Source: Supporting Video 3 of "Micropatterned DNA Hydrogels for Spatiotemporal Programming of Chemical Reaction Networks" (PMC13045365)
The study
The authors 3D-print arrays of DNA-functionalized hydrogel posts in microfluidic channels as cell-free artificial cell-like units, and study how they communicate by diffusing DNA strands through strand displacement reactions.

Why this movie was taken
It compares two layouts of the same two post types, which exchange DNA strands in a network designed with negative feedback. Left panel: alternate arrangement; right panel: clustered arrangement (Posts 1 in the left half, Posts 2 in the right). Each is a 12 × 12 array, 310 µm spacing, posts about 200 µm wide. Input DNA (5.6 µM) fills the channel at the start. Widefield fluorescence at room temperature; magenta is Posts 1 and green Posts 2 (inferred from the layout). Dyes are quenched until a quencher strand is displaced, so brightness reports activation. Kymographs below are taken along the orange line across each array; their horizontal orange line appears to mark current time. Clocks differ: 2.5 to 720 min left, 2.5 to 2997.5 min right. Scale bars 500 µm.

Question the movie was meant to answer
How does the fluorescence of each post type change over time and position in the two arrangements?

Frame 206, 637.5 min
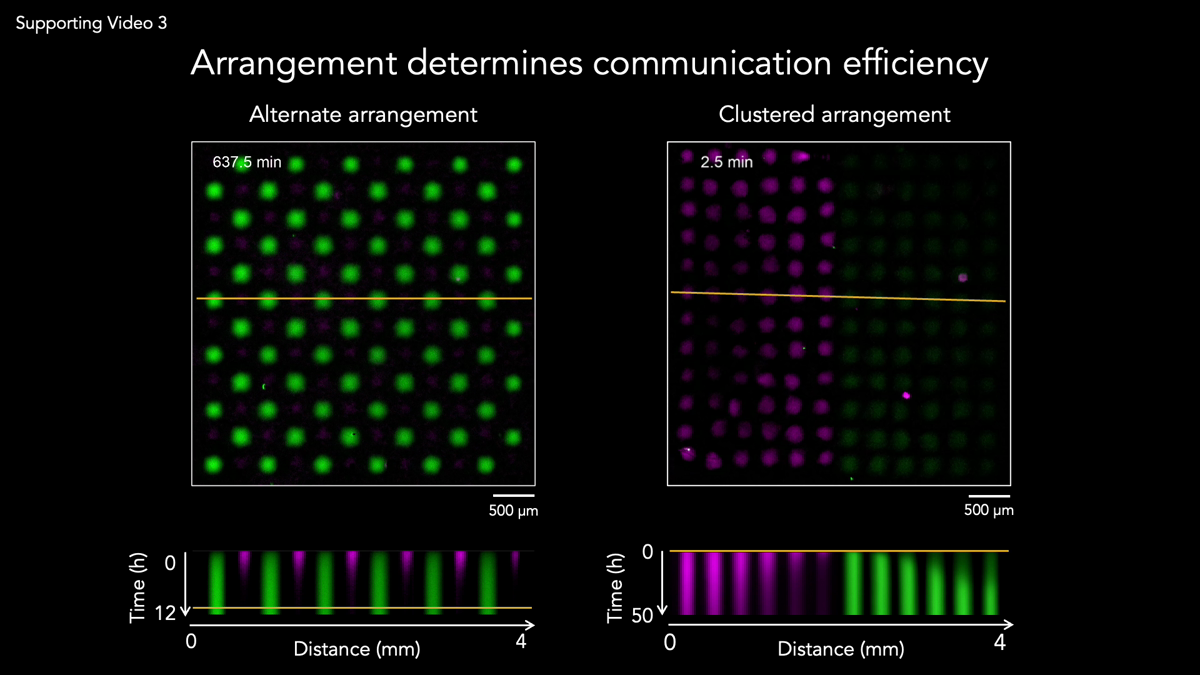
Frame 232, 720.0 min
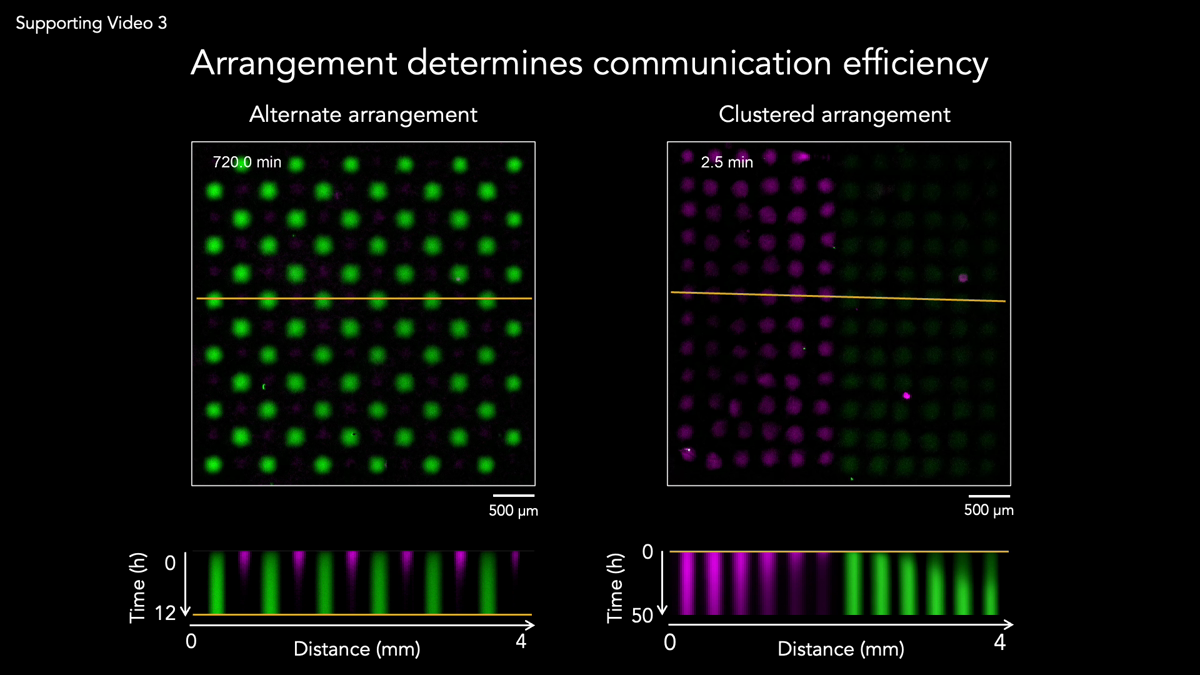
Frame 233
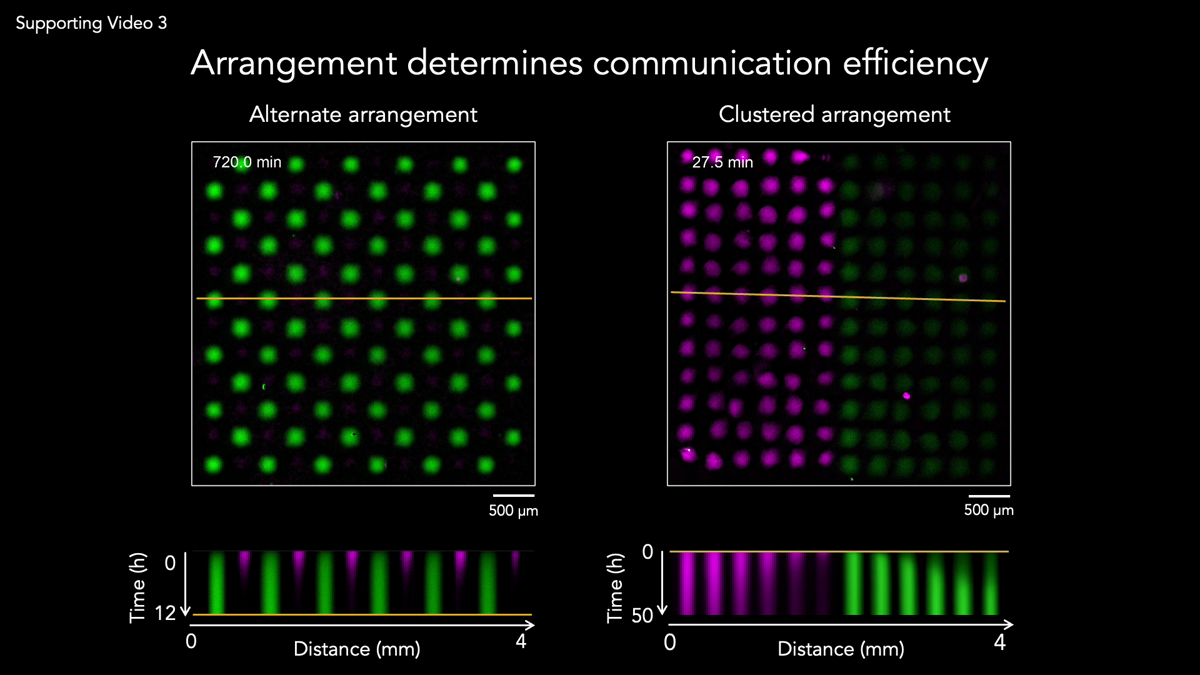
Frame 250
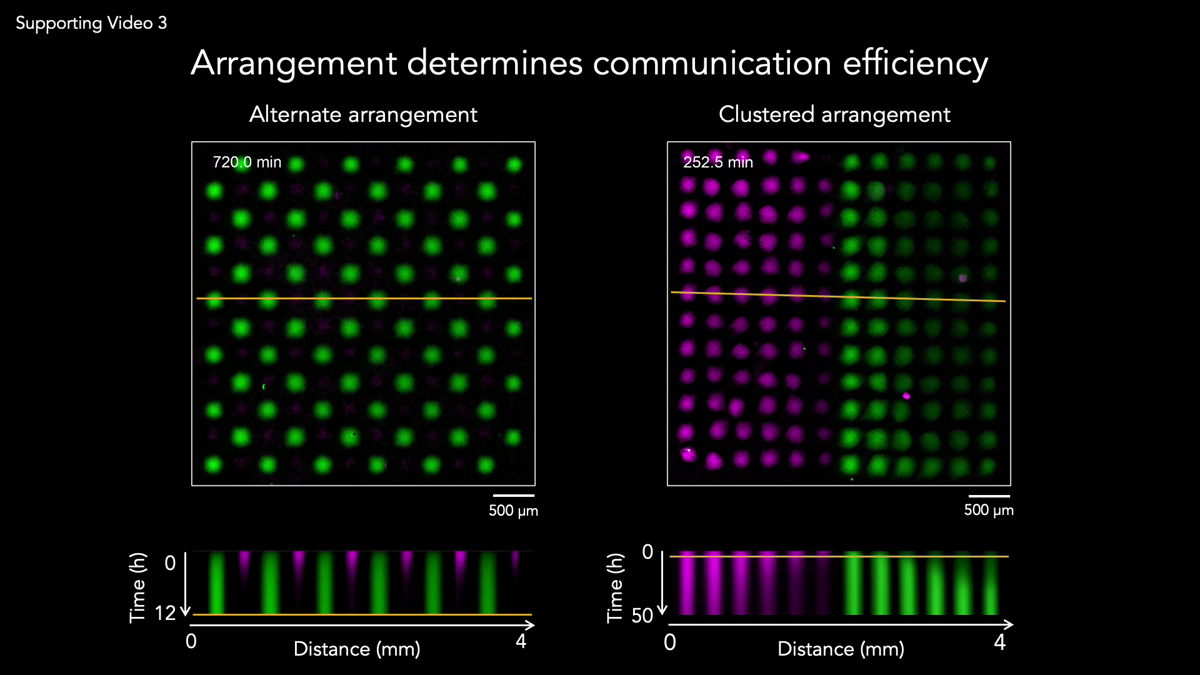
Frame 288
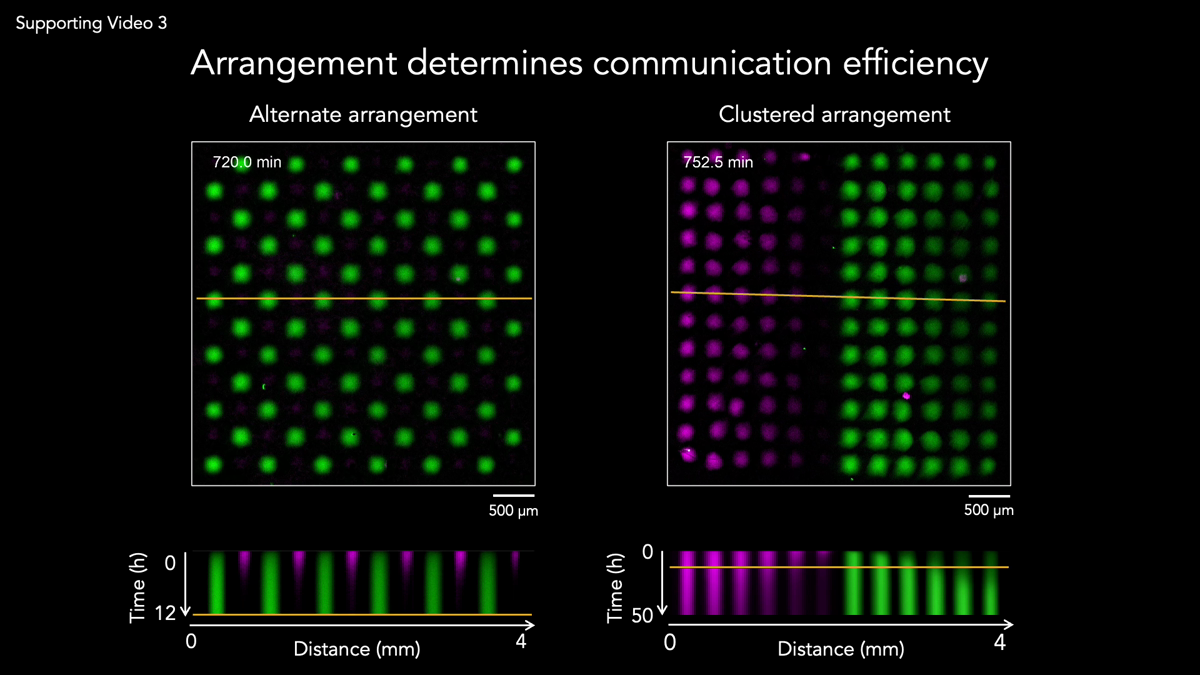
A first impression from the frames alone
A possible misplaced patch of Posts 1 material that lights and then fades inside Posts 2 territory. Seen: a diffuse haze in the Posts 1 channel overlaps this Posts 2 post. It is barely visible at 2.5 min, clearer at 27.5 min, makes the post look pale and mixed from about 147.5 to 512.5 min, and is hard to see by about 900 to 1,080 min. The post also seems brighter than others in its column at 147.5 min. The compact bright particles in the array do not rise and fall like this. Inference: a printing error or transferred gel may have left Posts 1 complexes here, giving an accidental activator surrounded by Posts 2. Its pulse would be a local copy of the feedback circuit. The haze is faint, and increasing Posts 2 brightness could mask it without any real shutdown.

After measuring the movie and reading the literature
A stray patch pulses in the wrong territory
One faint smear carrying the first gel type's dye sits on a post of the second type, lights after the input and fades over hours, but the post beneath it does not switch on early, so it looks like a fabrication leftover rather than a working stray sender.

In the clustered array, 1 of 66 measurable Posts 2 posts (row 2, second column from the boundary) carries an irregular smear in the Posts 1 colour. Only one other post is as bright in magenta, because of a particle; the next reads 5.4 against 25.6, and none of 45 gaps exceeds 4.7. The smear spills off its post. It is weak at 2.5 min, peaks near 42 min, halves by about 253 min and ends at background, staying in place. Bleed-through is excluded, since other posts' green climbs while their magenta stays flat. Outer posts and particles keep their signal far longer, which makes bleaching unlikely.

Part of the first report is wrong: the post is not brighter in its own colour. It looked pale because magenta was added.

The claim that it acts as an accidental activator fails its test. A simulation with the paper's constants predicts that a patch this bright should advance the post's half-activation by about an hour, or 27 min at half strength. Measured half-activation is 206-213 min, the latest of 12 posts in its column. It is one post, near a slow edge, so a weak effect could be hidden.

Nor is 'a local copy of the feedback circuit' shown. The simulated patch halves in 45-60 min, or 105 min with slowed kinetics. A second smear, inside Posts 1 territory, halved at about 306 min although adjacent posts took 940-1400 min and the model keeps it lit beyond 22 h. Fading may be quenching by Inhibitor or loss of loosely held strand; the movie cannot separate them. Three candidate smears in the alternate array did not stand out from ordinary Posts 2 magenta and are withdrawn.

The likely source, inferred, is fabrication: Posts 1 pregel is flushed over finished Posts 2, the channel is bathed in dye-labelled d1/Activator, and pre-Input blanks are subtracted. Leftover Anchor gel or d1-holding debris would appear only after Input.

The text read does not mention it. It is invisible in Fig. 4g. Fig. S10 shows that its column is not among those averaged, and the kymograph line is far away, so no plotted result is affected. The nearest opened paper is the source itself, whose printed posts pulse; searches found nothing equivalent. Conclusion: a real signal, very probably a fabrication artefact, of low interest. Printing graded small Posts 1 spots among Posts 2 would show how small a working sender can be.

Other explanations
1. Loosely held d1 or residue lights on Input and is then lost (desorption, detachment). About 40% as main cause of the fade, equal to Inhibitor quenching. For: both clustered hazes fade on similar time scales (253 and about 306 min) in opposite territories; no local activation. Against: the patch stays in place. My earlier counter-argument, that alternate-array hazes fade faster, is withdrawn: those are not separable from ordinary Posts 2 magenta.
2. Photobleaching. About 8%. Against: outer Posts 1 and particles keep their signal far longer. A thin film could bleach differently; not tested.
3. Bleed-through or masking by green. Under 2%.
4. Optical ghost or scatter of Posts 1. Under 3%. Isolated irregular shape; the 45 other gaps read 4.7 or less; total Posts 1 light falls far more slowly.
5. Fully functional accidental sender with a local feedback loop. About 6%. Its predicted advance is absent. A patch of 5% capacity would advance t50 by only about 10 min, which ordinary post-to-post and edge-row variation would hide.

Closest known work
Nearest opened: PMC13045365 (the source). Same: Posts 1 next to Posts 2 give a sharp transient pulse (Fig. 4n). Different: printed posts, not stray material. Left as new: only that one stray patch pulsed without advancing its host post.
PMC11363350 (opened at passages): antagonistic senders give transient, distance-dependent receiver activation in a channel; enzyme/pH vesicles, and no misplaced sender in the passages read.
Abstract openings only: PMC10540199 (timed pulses in strand displacement), PMC12972237 (extrusion multi-material printing suffers cross-contamination), PMC9405740 (failure modes in multi-resin stereolithography). No paper was found describing a stray DNA-gel patch that pulses.

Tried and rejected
- First crops were of the wrong columns; replaced by a check.
- Alternate-array hazes: withdrawn. Their peaks (13.4, 26.3, 16.4) fall within what Posts 2 posts show there (median 13.8, top 29.8). The best, (383,358), lies beside the 4th-highest of 55 Posts 2. After control subtraction its peak is 14.4 and half-time 150 min, against 107 raw. The low Posts 1 half-times in a check (68-130 min) were misplaced ROIs; 54 located Posts 1 give a median of 194 min, 167-206.
- Left-right green asymmetry of the post: lopsided away from the haze already at 2.5 min; no support. Gap green: no excess.
- Column-3 neighbour: t50 398 v 253, 464 and 451 in rows 1, 3 and 4; mirror rows similar, no effect claimed.
- Against my reading that there is no sender: the top rows are slower than the bottom ones, so one late post is weak evidence on its own.
- My simulation is approximate: boundary Posts 1 185-195 v 213 min measured, but far Posts 2 are too slow (883 v about 400 min).
- Compressed, display-scaled movie; minutes interpolated at about 13 per frame.

